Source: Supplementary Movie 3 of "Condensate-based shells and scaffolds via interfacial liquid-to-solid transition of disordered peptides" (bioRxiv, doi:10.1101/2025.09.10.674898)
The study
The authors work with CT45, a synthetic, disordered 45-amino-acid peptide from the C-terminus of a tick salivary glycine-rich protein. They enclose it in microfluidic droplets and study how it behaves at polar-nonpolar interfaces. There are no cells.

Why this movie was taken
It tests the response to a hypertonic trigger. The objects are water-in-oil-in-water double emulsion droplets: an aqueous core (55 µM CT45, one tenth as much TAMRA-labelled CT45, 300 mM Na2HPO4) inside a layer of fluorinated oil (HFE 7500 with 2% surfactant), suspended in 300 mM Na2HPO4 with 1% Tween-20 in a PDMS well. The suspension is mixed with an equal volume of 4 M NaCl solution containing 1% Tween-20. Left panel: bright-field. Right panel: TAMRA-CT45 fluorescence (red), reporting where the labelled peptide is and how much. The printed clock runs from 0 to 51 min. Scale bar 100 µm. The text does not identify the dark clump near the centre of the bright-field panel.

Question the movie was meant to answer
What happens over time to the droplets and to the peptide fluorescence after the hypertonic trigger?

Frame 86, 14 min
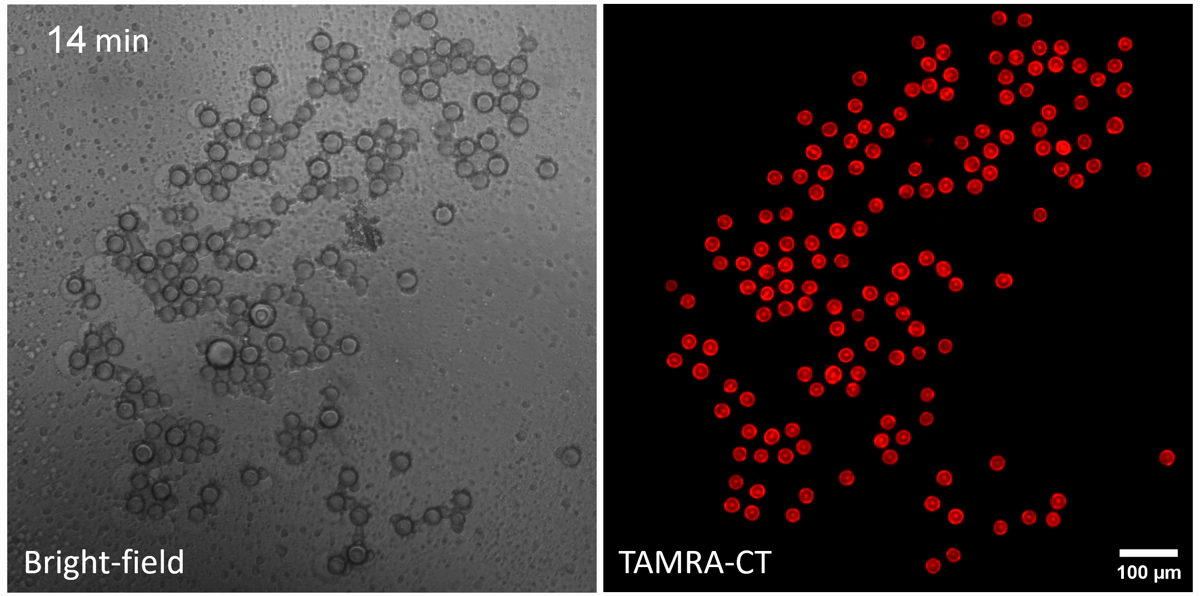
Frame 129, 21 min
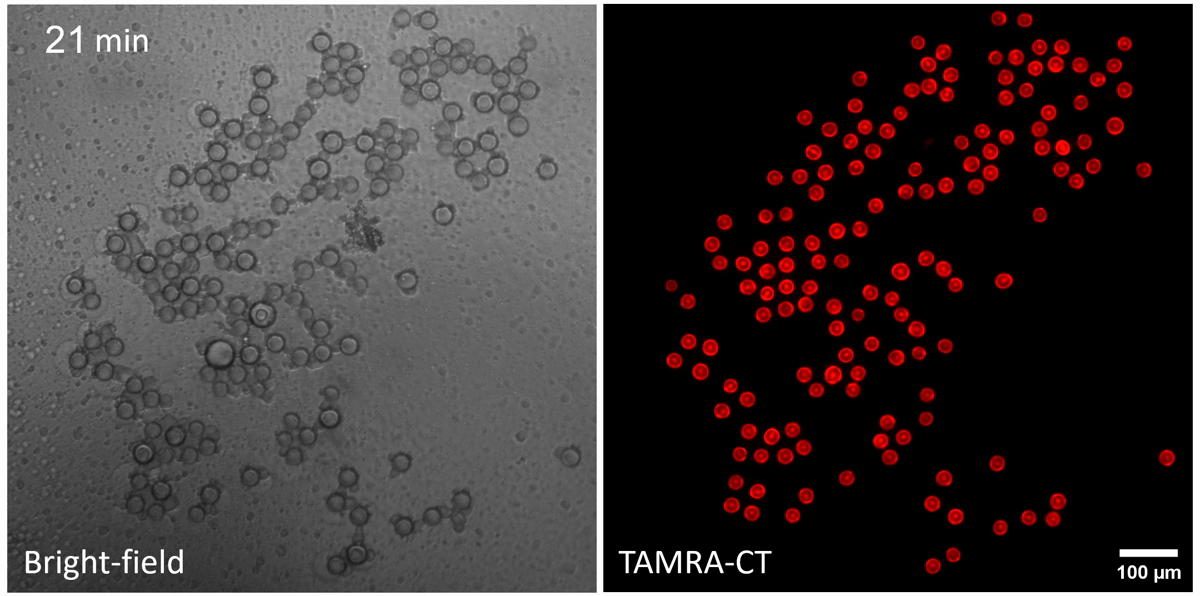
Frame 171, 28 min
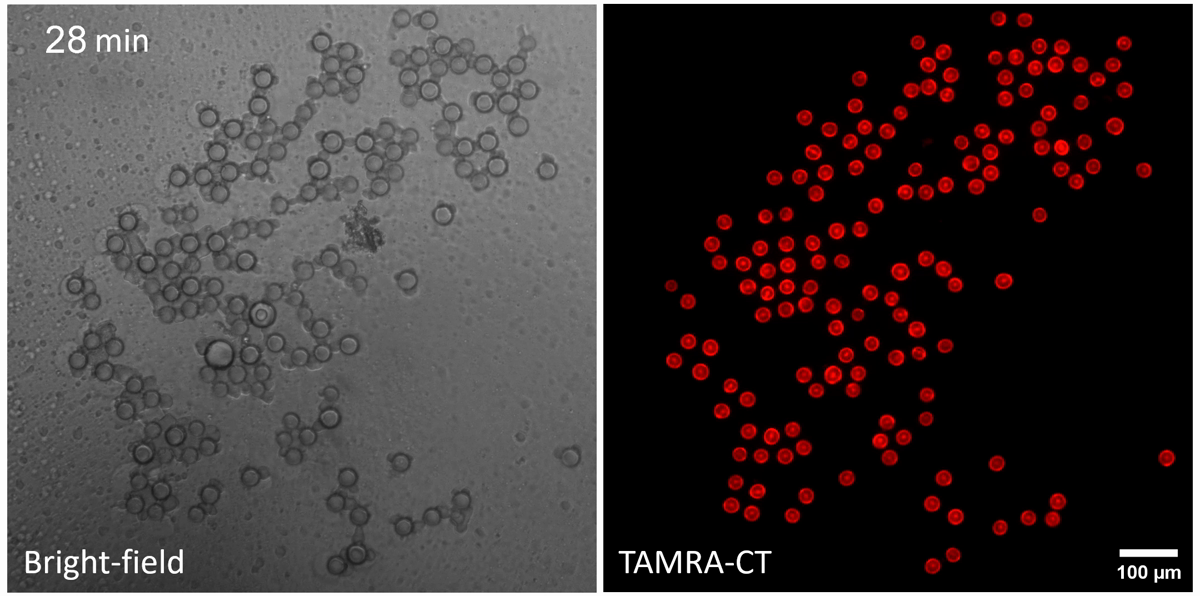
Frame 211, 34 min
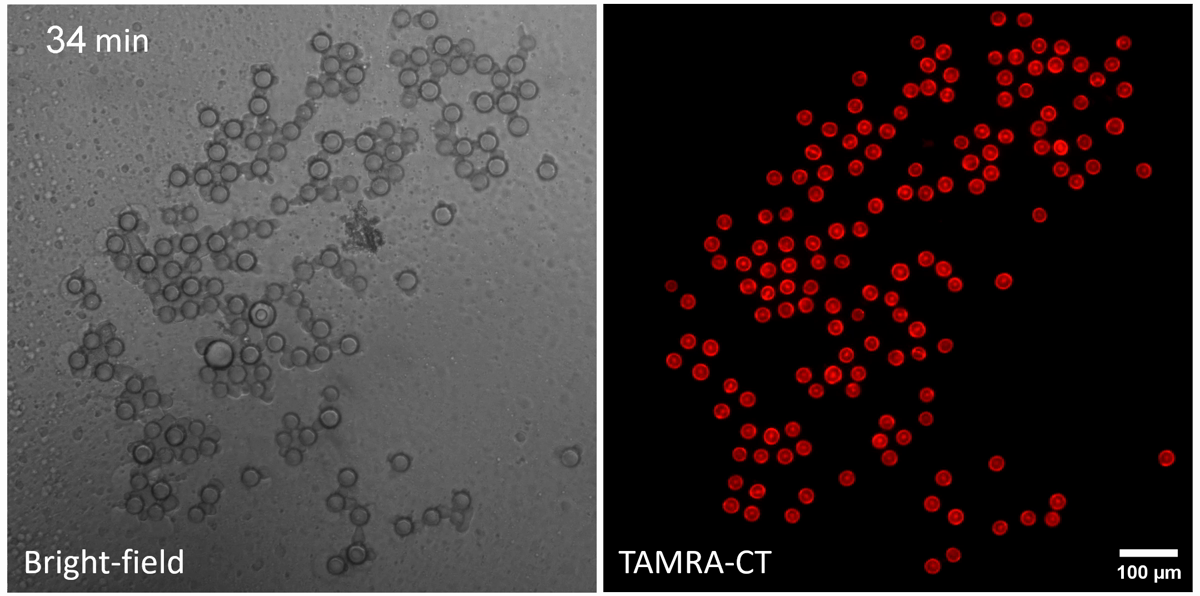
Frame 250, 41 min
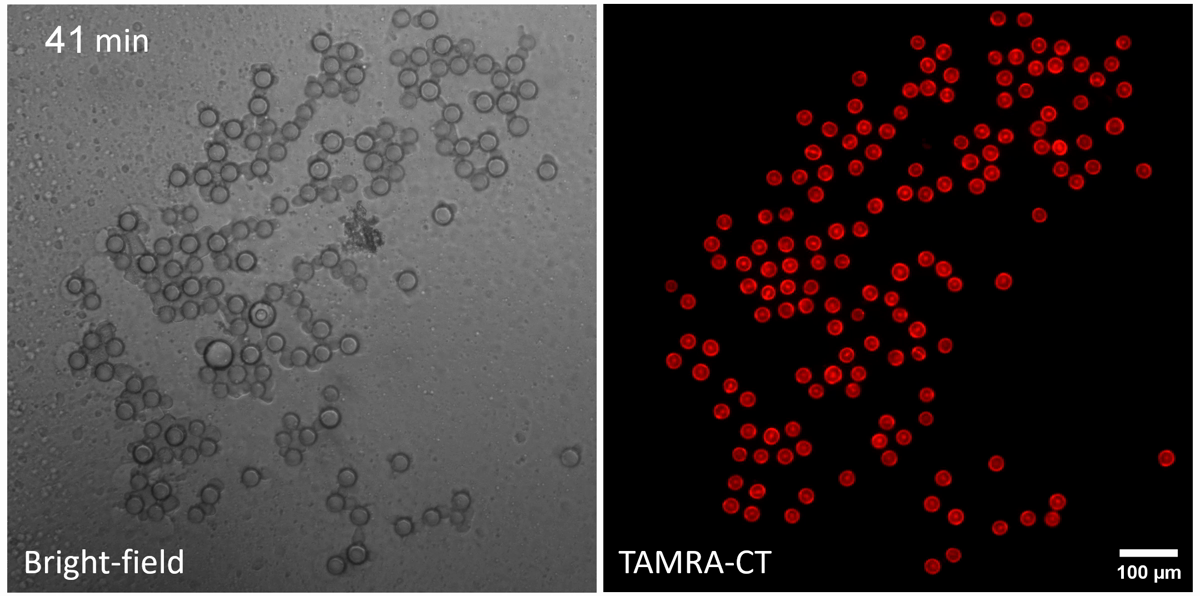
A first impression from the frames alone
A bright TAMRA-CT45 patch travels around the rim of a core that has stopped shrinking. Seen (notes made from full-size frames; too small to follow on the contact sheets): the core reaches about 23 µm by 10–11 min without a central spot. Its bright rim patch changes angle by 21 min and again by 48 min, while core size and outer outline hold. Inference: the core rotates inside its oil with a patch fixed in the coat, or a patch slides along the interface. The first implies a coat that holds an asymmetry for over 30 min, the second a coat that still flows. A lens effect tied to the core centre would not travel. The unequal oil thickness around this core may itself cause the asymmetry.

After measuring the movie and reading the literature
Peptide-coated droplet cores slowly turn
After salt has shrunk the droplets, a bright spot on one peptide coat creeps about a third of a turn in 40 minutes, and in 43 other cores opposite halves of the rim pattern turn together by 30 degrees or more, in either direction, as solid balls would.

Three things could not be tested: whether the core turns inside its oil or the whole droplet turns, since the oil carries no mark; whether cores also tilt; and what drives the motion. The target core also failed one of two rigidity tests.

The bright patch is real and it travels. In the small core within thick oil, radius stays near 11.7 µm from 11 to 51 min while the patch moves clockwise from the top of the rim to the lower right, about 122 degrees. The stage shifts by at most 0.3 pixel. The two sudden jumps, near 34 and 44 min, fall on full refreshes of the compressed video; the net turn stands, the steps should not be trusted.

The first reader left two readings open: a turning core with a fixed patch, or a patch sliding on a fluid interface. With the patch masked, the rest of this core's rim is best described as a fixed part plus a part turning with the patch; no other core's record does as well. But when its rim is cut into halves and each half is tracked, the two give different turns, about 45 and 105 degrees. Turning is favoured for this core, at about 75%.

Other cores give better evidence. Halves agree within 20 degrees in 131 of 157, though 60 of these hardly turn and prove little. The informative count is 43 cores that turn at least 30 degrees with both halves together, 22 one way and 21 the other; 26 cores disagree. In the fastest core two marks diverge, through lost tracking or real slip. The paper's bleaching test, with no refilling in 2 min, agrees with a solid coat but is too short to exclude flow over 40 min.

Heat alone would turn such balls by 26-31 degrees in 42 min; the measured spread is 37. In Movie 1, 13 larger cracked shells turn 20 degrees in about 8 h against 23 predicted. Heat thus explains the size. It does not explain persistence in Movie 3 (exponent 1.52, interval 1.40-1.63, against about 1), whereas Movie 1 gives 1.18. A lasting weak torque in Movie 3 is inferred, not shown.

In the text and figures looked at, the paper does not report the turning, though it reports the solid coat and condensate spots. The nearest published case opened is magnet-driven turning of an inner droplet. What remains new is modest: undriven turning of peptide-coated cores, a bleach-free hint of rigidity, and a warning for long recordings that follow one rim position.

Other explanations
1. Patch sliding or flowing along the interface (about 20% for the target). For: target and 25 other cores fail half-rim agreement; core 0 marks diverge. Against: masked-rim co-rotation, 43 agreeing turning cores. A decisive two-mark bleach is not available.
2. Patch set by unequal oil thickness or lensing (<5%). Against: core centroid fixed within about 1 px while the patch goes 122 deg. The bright-field fit of core offset hit its search limits, so this rests on the centroid alone.
3. Stage, focus, illumination or cluster motion (<2%). Against: shift at most 0.3 px, mixed directions, mean step near 0 and no link between turning and displacement (r = 0.04).
4. Compression artefact: real for the timing of the steps, not for the net turn.
5. Neighbours turning like gears: not supported; touching pairs r = +0.21, p = 0.20 (+0.35 untested for significance with the 1-min tracker).
6. Pure thermal rotation: right size in both movies; the persistence in Movie 3 goes against it.

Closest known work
Nearest published case opened: PMC8708173 (rotation passages read): the inner droplet of a core-shell Janus emulsion rotates when magnetite sits at its interface and a magnet is moved. Same: an inner body turning within a droplet. Differs: external magnetic drive, no protein shell, directed turning. Left as new: undriven turning of peptide-coated cores in both directions, used as a read-out of coat rigidity.
Source preprint 10.1101/2025.09.10.674898 (opened): same shells, solid by FRAP and cracking; no rotation found in it.
PMC11794139 (opened, selected passages): parent tick protein condensates age towards a gel; no rotating shells in the passages read.
PMC4086434 (search abstract only, not opened): rotational tracking of colloids in a gel.
Rotational Brownian motion of spheres is established physics. The searches cover titles and abstracts only.

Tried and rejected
Stepwise stick-slip turning at 34 and 44 min: the steps fall on video keyframes. Gear-like coupling: not significant. Cluster motion or drift: rejected. Pure Brownian motion as a full account of Movie 3: magnitude fits, persistence does not.
Failed or weak measurements: bright-field core offset fits hit their bounds; patch radius gave 0.71-0.77 of core radius in the clean reads, but other frames caught a neighbour; local mark tracking stayed put on core 69 (-10 deg) while its bright band visibly moved. Two scripts stopped with errors and were rerun. Movie 1 positive control: imposed 40 deg turns recovered in 100%; the looser first set of 38 objects (rms 17.6 deg) included at least one non-droplet, so the stricter 13 are quoted.

